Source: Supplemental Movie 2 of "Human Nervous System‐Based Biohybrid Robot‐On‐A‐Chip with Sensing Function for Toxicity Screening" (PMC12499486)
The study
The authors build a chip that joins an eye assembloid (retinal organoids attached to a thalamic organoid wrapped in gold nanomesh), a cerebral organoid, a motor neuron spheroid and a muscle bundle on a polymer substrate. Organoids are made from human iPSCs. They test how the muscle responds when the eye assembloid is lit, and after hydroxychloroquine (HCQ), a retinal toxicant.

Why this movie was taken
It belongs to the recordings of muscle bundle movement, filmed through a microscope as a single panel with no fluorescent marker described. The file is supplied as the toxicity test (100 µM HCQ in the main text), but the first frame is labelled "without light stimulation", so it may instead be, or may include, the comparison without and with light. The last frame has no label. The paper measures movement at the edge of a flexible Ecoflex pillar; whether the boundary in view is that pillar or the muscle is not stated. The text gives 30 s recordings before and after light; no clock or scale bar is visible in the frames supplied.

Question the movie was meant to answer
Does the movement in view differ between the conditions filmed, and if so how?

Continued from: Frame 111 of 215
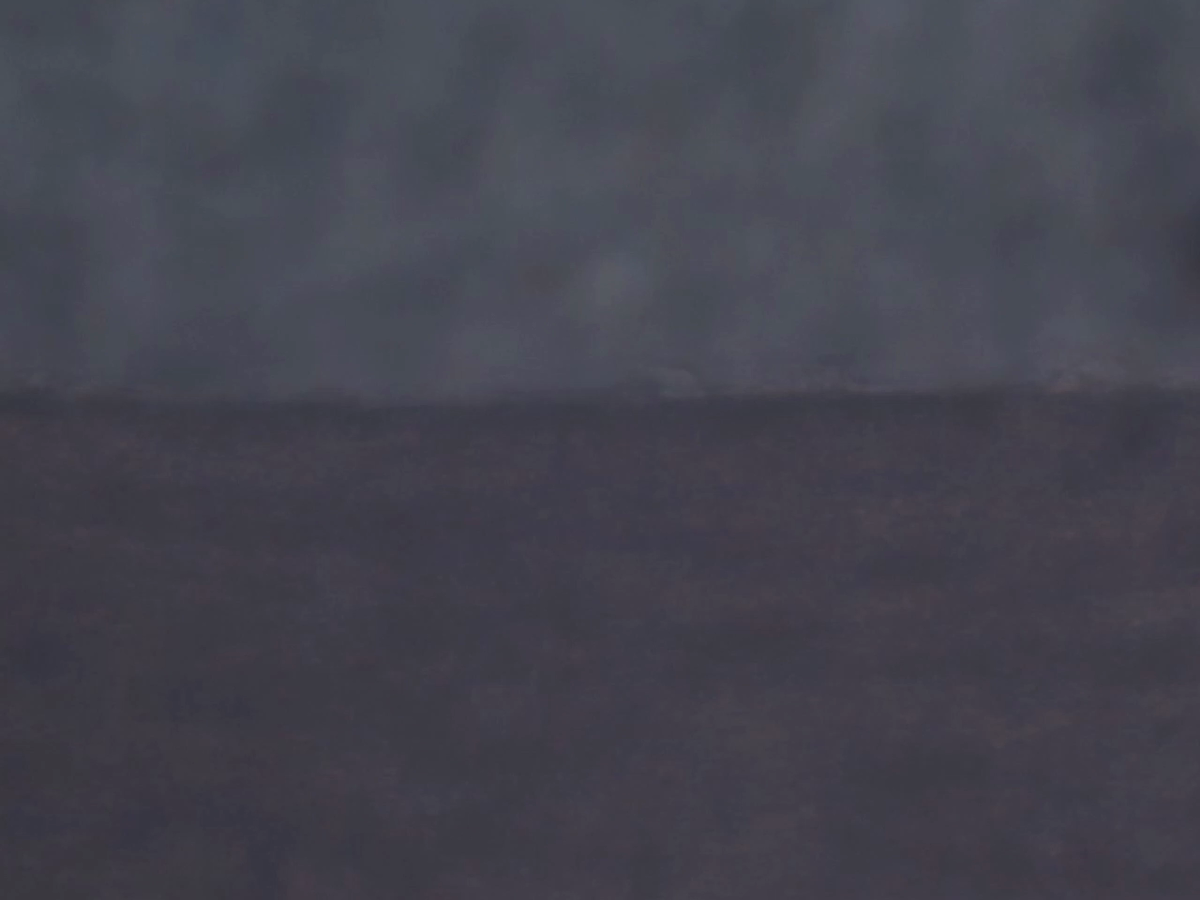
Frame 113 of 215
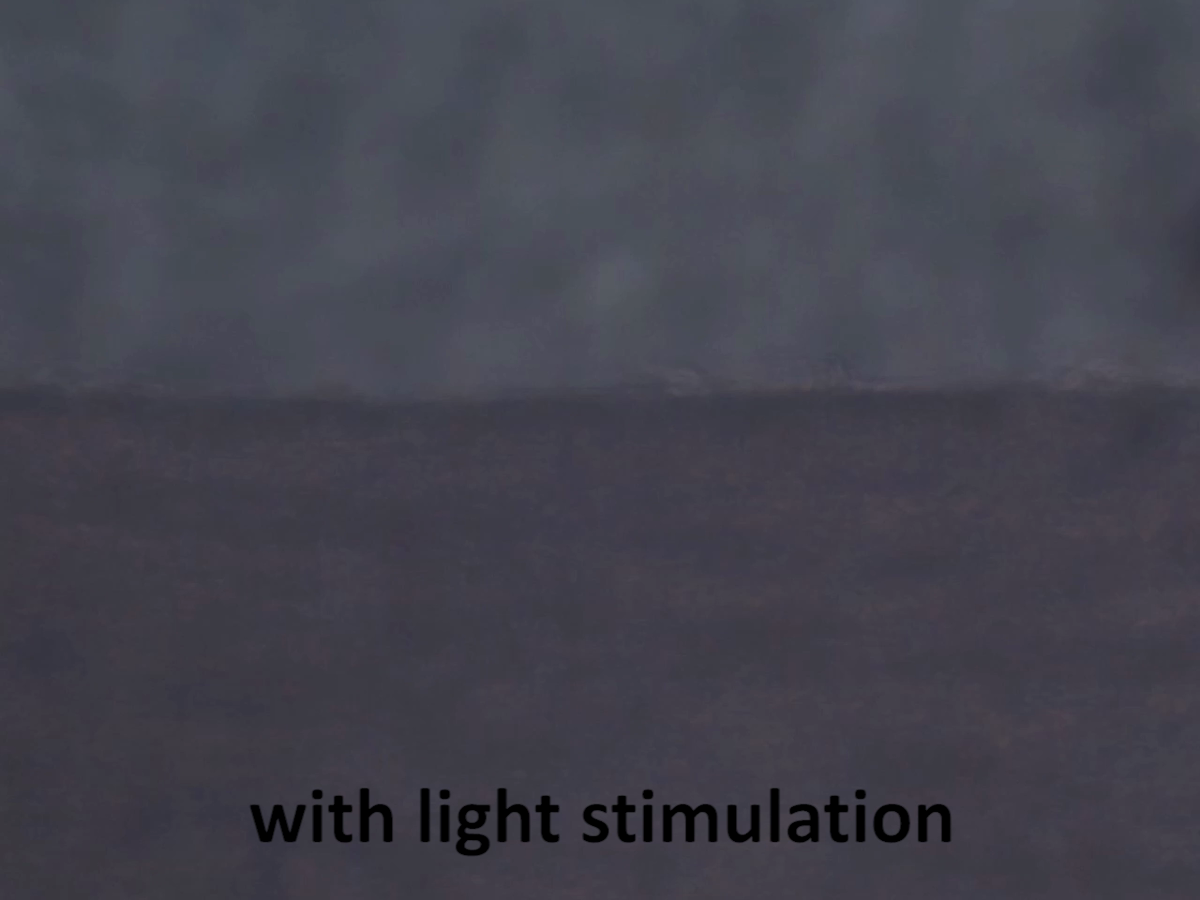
The system is now in its labelled light condition, so photoreceptors in the eye assembloid should be hyperpolarising and changing the drive passed through the neural tissues to the motor neurons. The body beside the edge moves only slightly: by frame 113 it sits a little further outward than at frame 111, with the blurred background in place. Such a shift is within the unlit wavering and cannot be called a light-evoked contraction.

The "with light stimulation" label makes the brightening at frame 111 most likely the start of the lit recording, either by a cut or by light onset. In the paper's other movie the same label also appears a few frames after the change of shot. Frames 50 to 103 therefore probably belong to the unlit baseline. Frames 104 to 110, which are slightly dimmer and include the lengthwise jerk, are less certain.

The movie thus contains the light comparison, though HCQ status remains unstated. The baseline is continual side-to-side motion with its largest outward swings near frames 5, 29, 34, 41 and 87, against which lit movement should be judged.

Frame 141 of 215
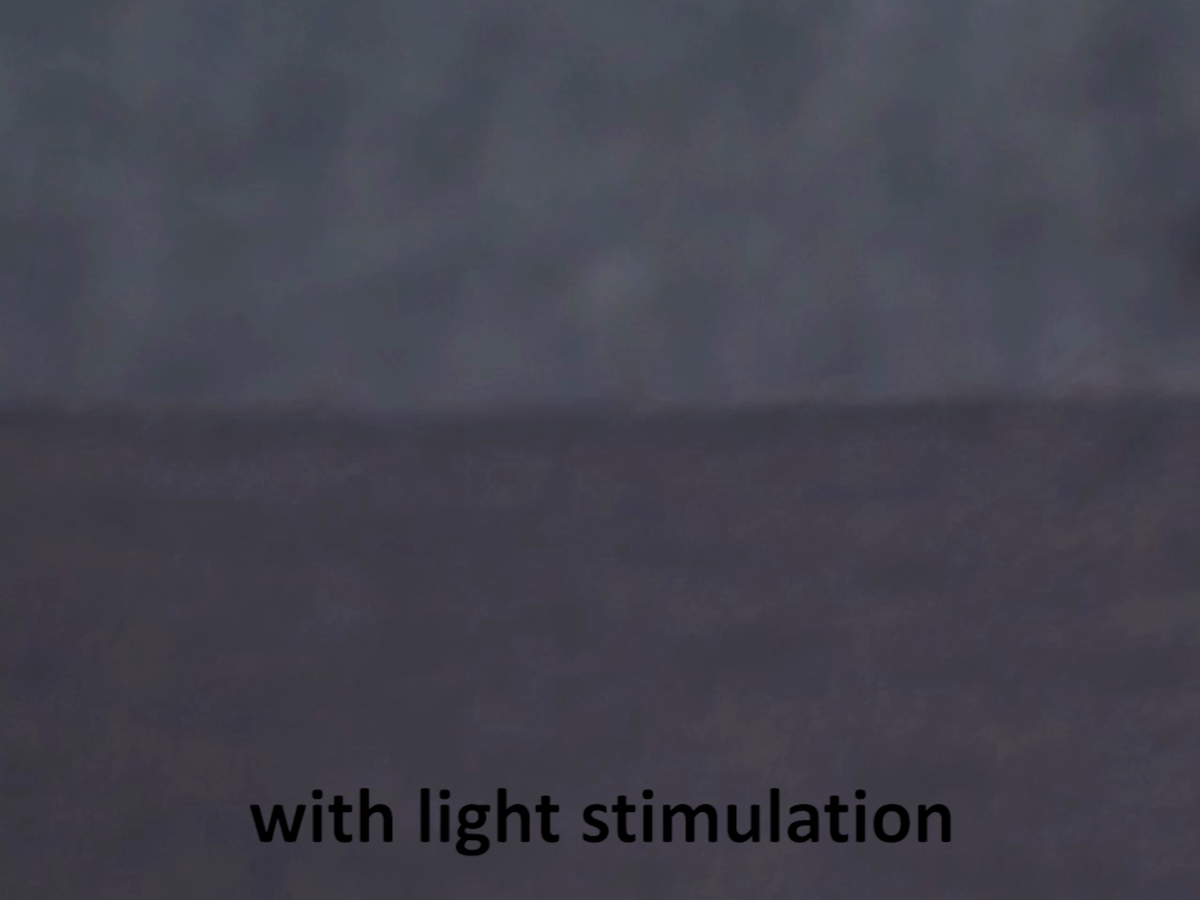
Under the light label the body continues its side-to-side motion and adds lengthwise jerks. The edge is outward at frame 115, shifts inward and remains there through frames 116 to 121, recovers at frame 122, and is outward again at frame 130 and at frames 137 to 140. At frames 121, 124 and 134 the projections jump toward the same end of the body as at frame 105, then return by the next image. At frame 141 such a jerk comes with the largest inward step so far, about 2% of the field height, while the background stays put.

If muscle drives these jerks, a brief shortening pulling along the bundle, followed by calcium clearance and elastic recoil, would fit their speed and constant direction. A repeated tug on the support could look similar. The loss of sharpness at frames 124 and 141 suggests that the body was moving fast or left the focal plane, though compression could contribute.

The side-to-side motion overlaps the unlit motion, in both directions. The jerks are the new feature: none occurred up to frame 103. Visually evoked motor neuron drive is possible, but one jerk at frame 105 came before the light label.

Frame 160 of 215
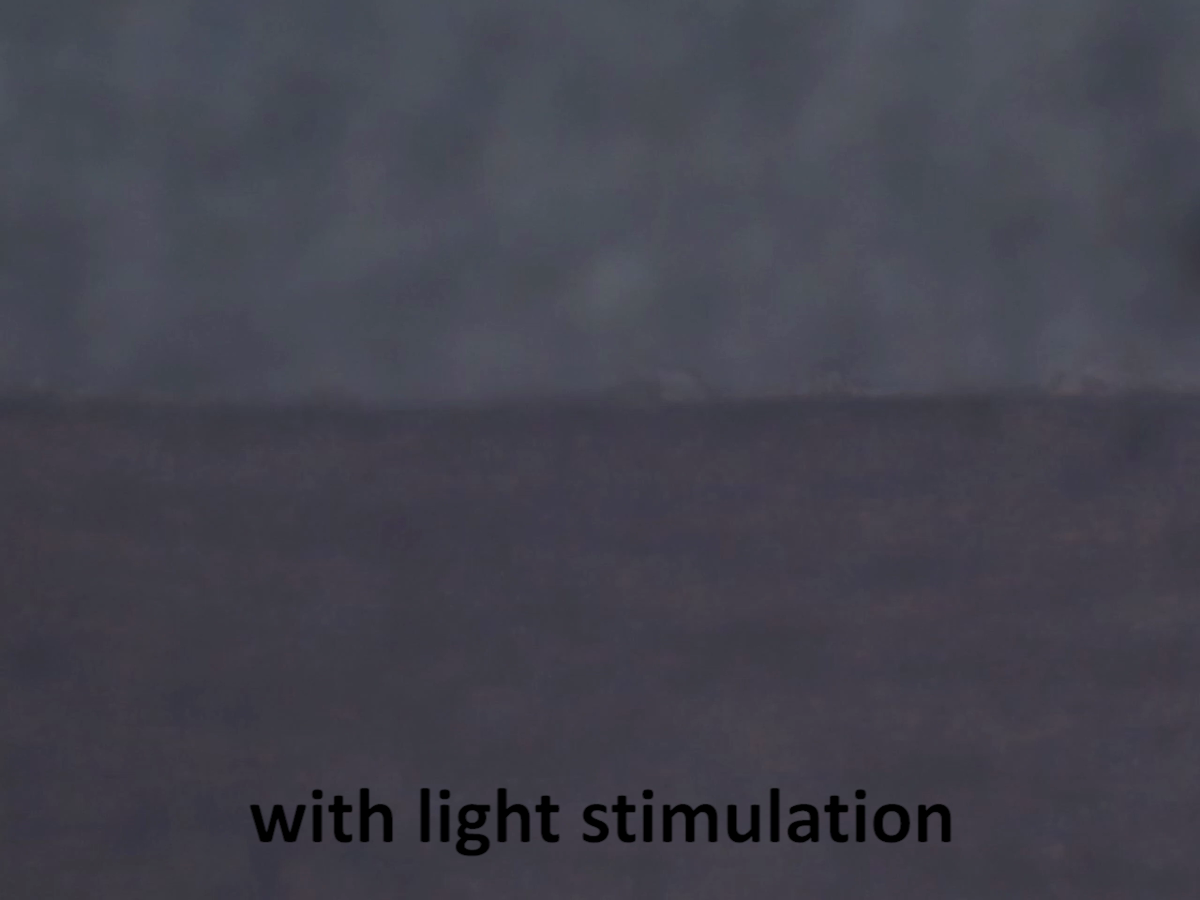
The body recovers from the jerk at frame 141 by the very next frame and then shows only side-to-side motion. The edge and its projections are back in place at frame 142; the edge then goes outward at frame 145, inward at frame 147, outward at frame 148, inward at frame 150, outward at frames 153 to 155, inward at frame 156, outward at frame 157, and moves steadily inward to frame 160. The blurred background stays put, and the projections make no lengthwise jump in this interval.

Recovery within one frame rules out lasting drift at frame 141. If muscle made that jerk, the shortening was very brief and the tissue or soft support recoiled at once; a mechanical tug would also fit. The swings that follow resemble the unlit ones in size and in how often they reverse, so weak twitches or vibration explain them equally well.

This stretch shows that the lit condition is not continuously livelier. The jerks come singly or in groups with pauses between them, so a visually evoked motor neuron drive, if present, is intermittent and still unproven.

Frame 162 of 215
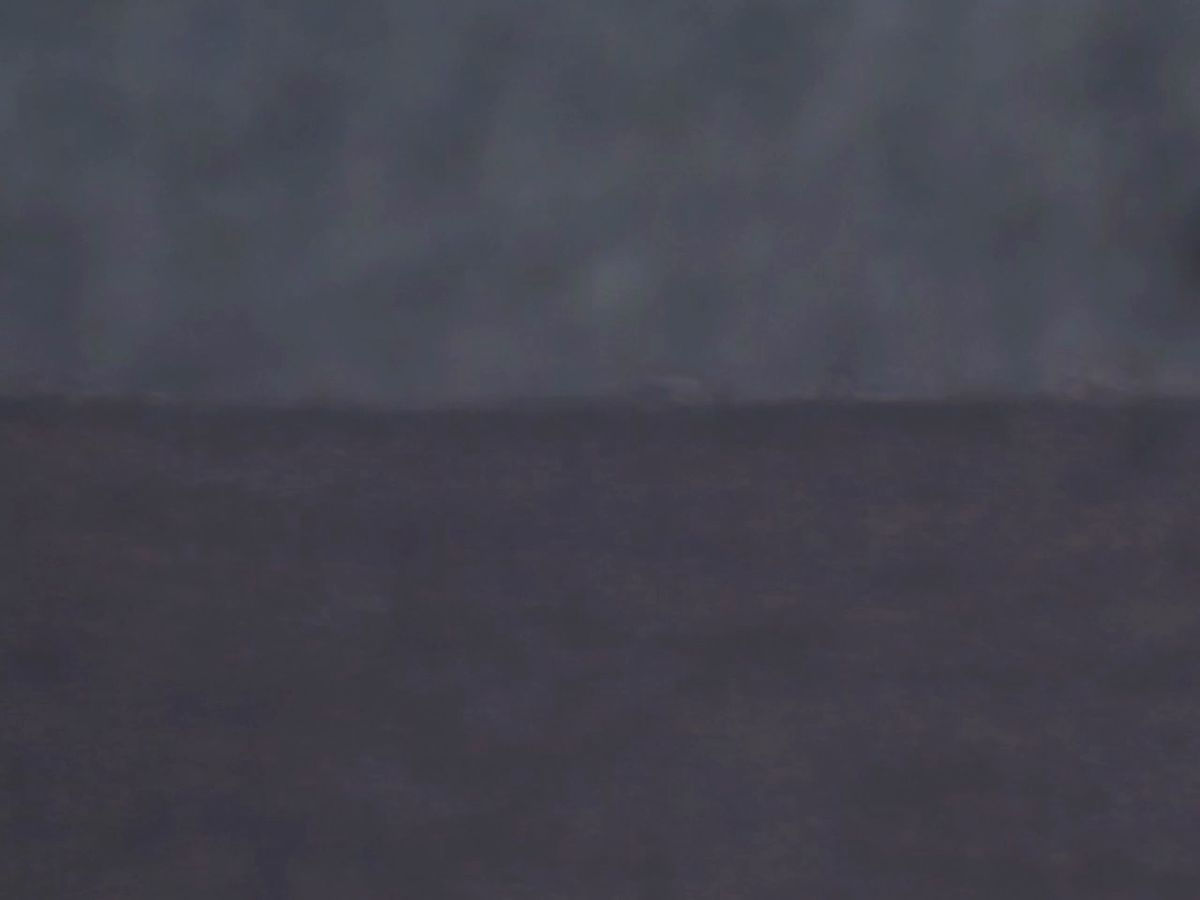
The body continues to settle back from its outward peak near frame 157, with no new contraction evident. By frame 162 the edge and its small projections sit slightly further toward the darker side than at frame 160, while the blurred background holds its place. If muscle is the source, this would be the tail of relaxation, with myotubes clearing calcium and the soft support recoiling. The shift is small enough, though, to be passive wavering.

The "with light stimulation" label has gone, but the view keeps the brightness and spectral balance it took on at frame 111. The first label also vanished after about 50 frames without any such change, so this is more likely a timed caption ending than the stimulus being switched off. The photoreceptors are therefore probably still in the lit condition, and later movement can be provisionally counted with it, although neither light-off nor a cut is strictly excluded.

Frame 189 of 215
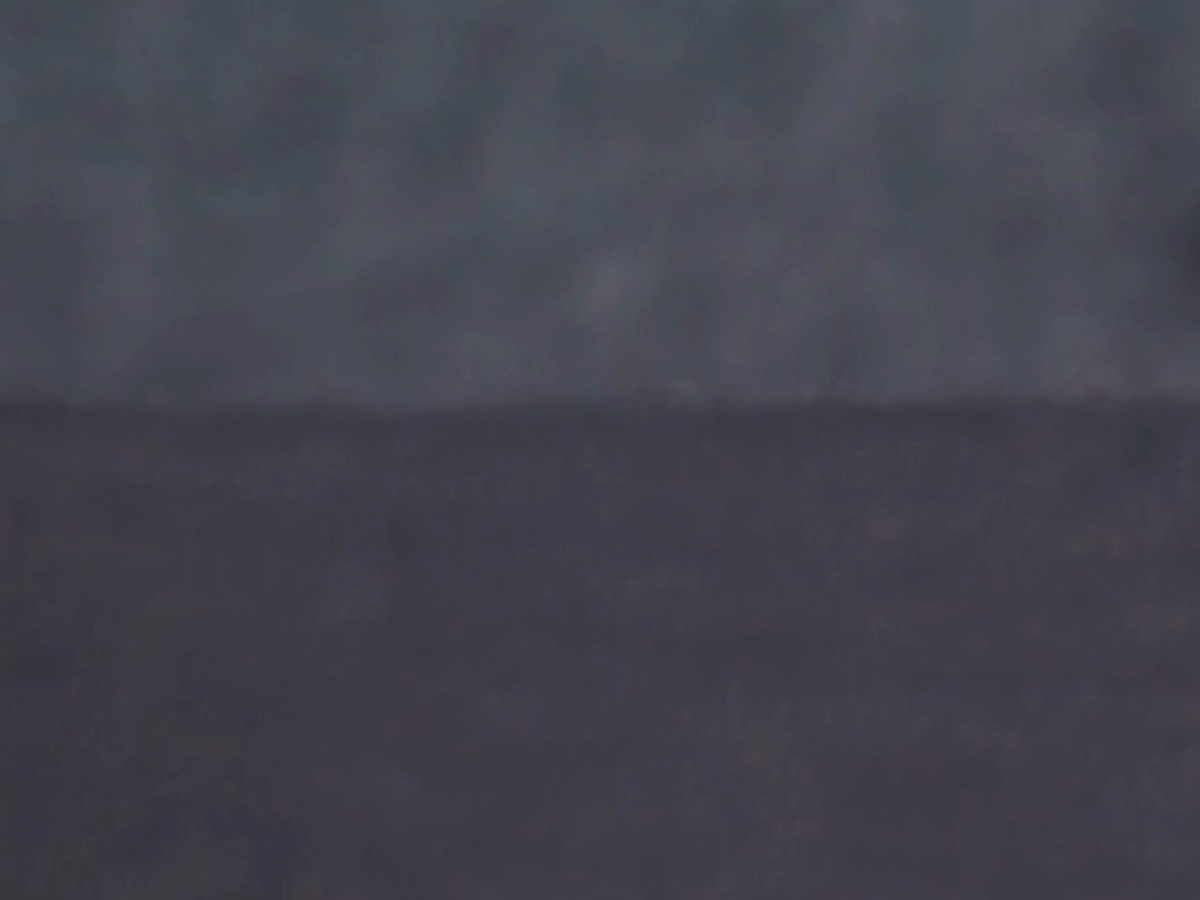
The body makes its strongest movements so far in the provisionally lit condition, and they are uneven lengthwise jerks. The edge dips inward at frame 166, and at frame 168 the projections jump toward the same end as in earlier jerks. From frame 174 to 176 a larger jerk combines with a deep inward move and a tilt of the edge; all recover by frame 177. Another deep jerk follows at frame 183, recovered along the body by frame 185. The edge is moderately outward at frames 173, 180 and 188, and is inward again at frame 189, while the background stays put.

In the large jerks the middle of the edge shifts lengthwise by more than 2% of the field width, and the parts toward either side by about half as much or less, so the body deforms or turns. Uneven recruitment of myotubes along the bundle could pull it this way, with relaxation and elastic recoil restoring it. A support tugged at one point could do the same.

These jerks exceed anything in the unlit recording in lengthwise and inward travel, as stronger motor neuron drive might produce. Their link to light still rests on one recording of each condition and on captions that have now gone.

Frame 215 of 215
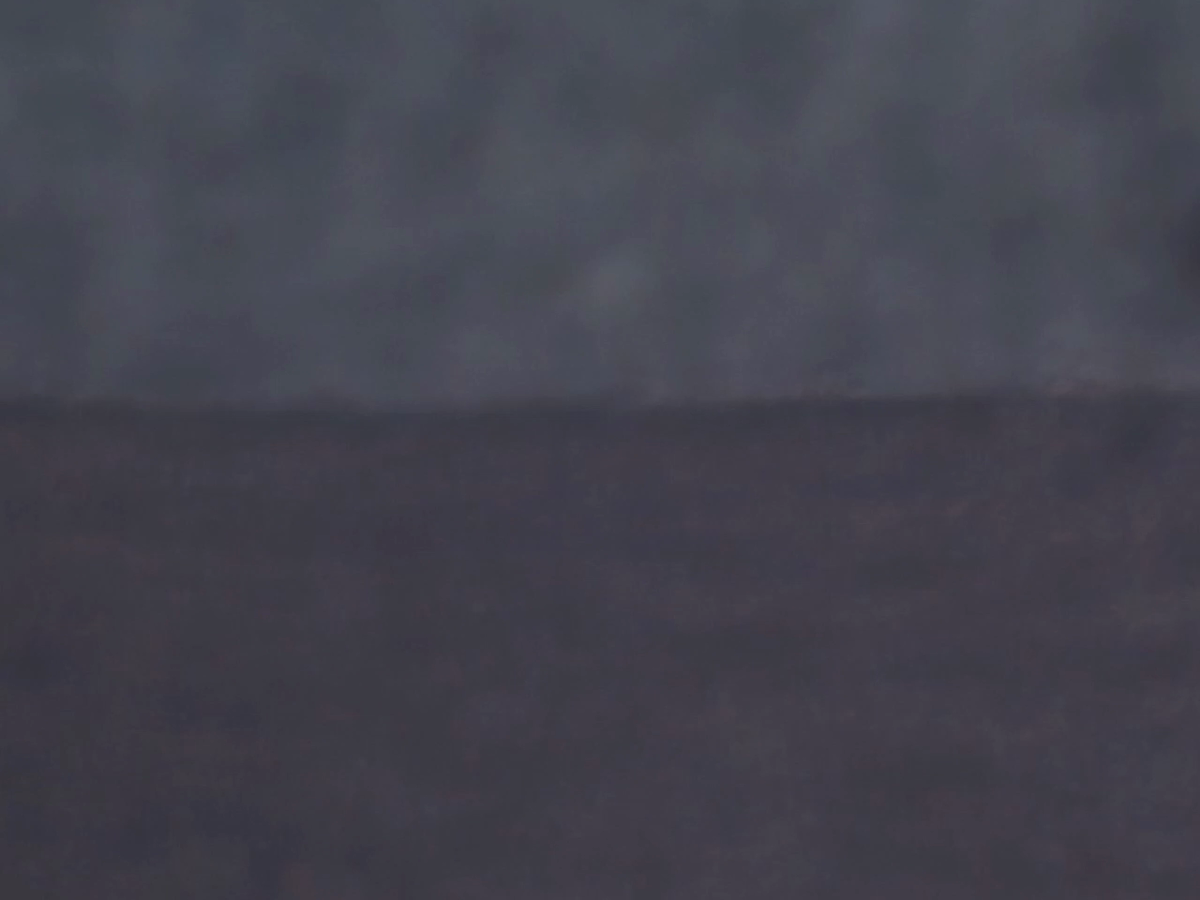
The body alternates ordinary outward swings with further deep jerks in the provisionally lit condition. The edge is slightly outward at frame 192, then from frame 195 to 198 it moves deeply inward while the projections jump toward the same end as before. It recovers at frame 199, swings outward at frames 200, 206 and 209 and inward at frames 202 and 208, and jerks again at frame 211, recovering at 212. A milder, tilted jerk is in progress at frame 215, where the movie ends. The background stays put.

The constant direction and quick recovery fit repeated brief shortening of unevenly recruited myotubes, with calcium release and reuptake each time. A recurrent tug on the support would fit too. The intervals between jerks are irregular, which argues against a simple pacemaker or a steady vibration as their source. Between jerks the body also lies slightly further inward on average than in the earlier recording, as raised muscle tone or slow drift could produce.

The lit recording is livelier mainly because of these jerks; the swings between them remain close to the unlit ones. That agrees with added visual drive without proving it. With HCQ status unstated, toxicity cannot be judged.

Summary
The chip links human iPSC-derived tissues so that light on the eye assembloid can change retinal output, pass through neural organoids to motor neurons, and make muscle fibres contract. Calcium release would shorten the fibres, and calcium reuptake with elastic recoil would restore them. The movie shows only the last step, as displacement of a body that may be muscle or pillar. No clock is visible, so times are frame numbers; about one frame in three repeats its neighbour.

In the unlit part (labelled to frame 49, probably continuing to at least 103), the body swung continually from side to side over about 2% of the field height, with its largest outward moves near frames 5, 29, 34, 41 and 87. The view dimmed slightly at 104, and at 105 the body made its first lengthwise jerk. The view brightened at 111 and the light label was present by 113. The side-to-side motion continued, joined by brief jerks toward one end of the body at 121, 124, 134, 141, 168, 174 to 176, 183, 195 to 198, 211 and 215. Five of them (141, 174, 183, 195, 211) carried the edge deeply inward. The blurred background held its place throughout.

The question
The movement differs between the two conditions. Side-to-side motion is present in both and overlaps in size: its spread rises by about a third under light, and by less than a fifth once the jerks are left out. The clear difference is the lengthwise jerks: none in frames 1 to 103, one at 105 in the uncertain stretch before the light label, and ten from 111 to the end. A light effect is therefore supported but not proved. There is one recording of each, much of it is unlabelled, the jerk at 105 precedes the label, and the change at 111 prevents a latency measurement.

HCQ is never labelled here. The paper's other movie carries the HCQ panel, so this file is probably the light comparison despite its title, and toxicity cannot be judged from it. In that other movie the band jerks several times in the lit panel, makes only a few small shifts in the unlit panel, and is nearly still with HCQ. Debris beside the band moves with it, however, so the support or the whole view may be displaced.

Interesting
1. The body moves without light. Myotubes or motor neurons may be spontaneously active (related cultures contract spontaneously, PMC4672046), although vibration could do the same. I am confident of the motion but unsure of its source. Tetrodotoxin, an acetylcholine receptor blocker and a myosin inhibitor would separate neural, synaptic and contractile contributions; a muscle-free pillar would test vibration.

2. The jerks share one direction and are uneven, larger at the middle of the view than at its sides, with the edge tilting. Myotubes may be recruited unevenly, perhaps through patchy innervation, or the support may be tugged at one point. I am confident of the jerks, less so of a muscle origin. Calcium imaging with tracking at several edge points, then staining for neuromuscular junctions, would test this.

3. The jerks come at irregular intervals, and the side-to-side motion shows no steady rhythm in either condition. Irregular bursts of motor neuron firing could produce the jerks, while a single pacemaker or a constant vibration would not. Confidence is low to moderate, since only about ten jerks were seen. Long recordings with motor neuron electrodes and repeated light pulses of known timing would show whether each jerk follows a burst and a flash.

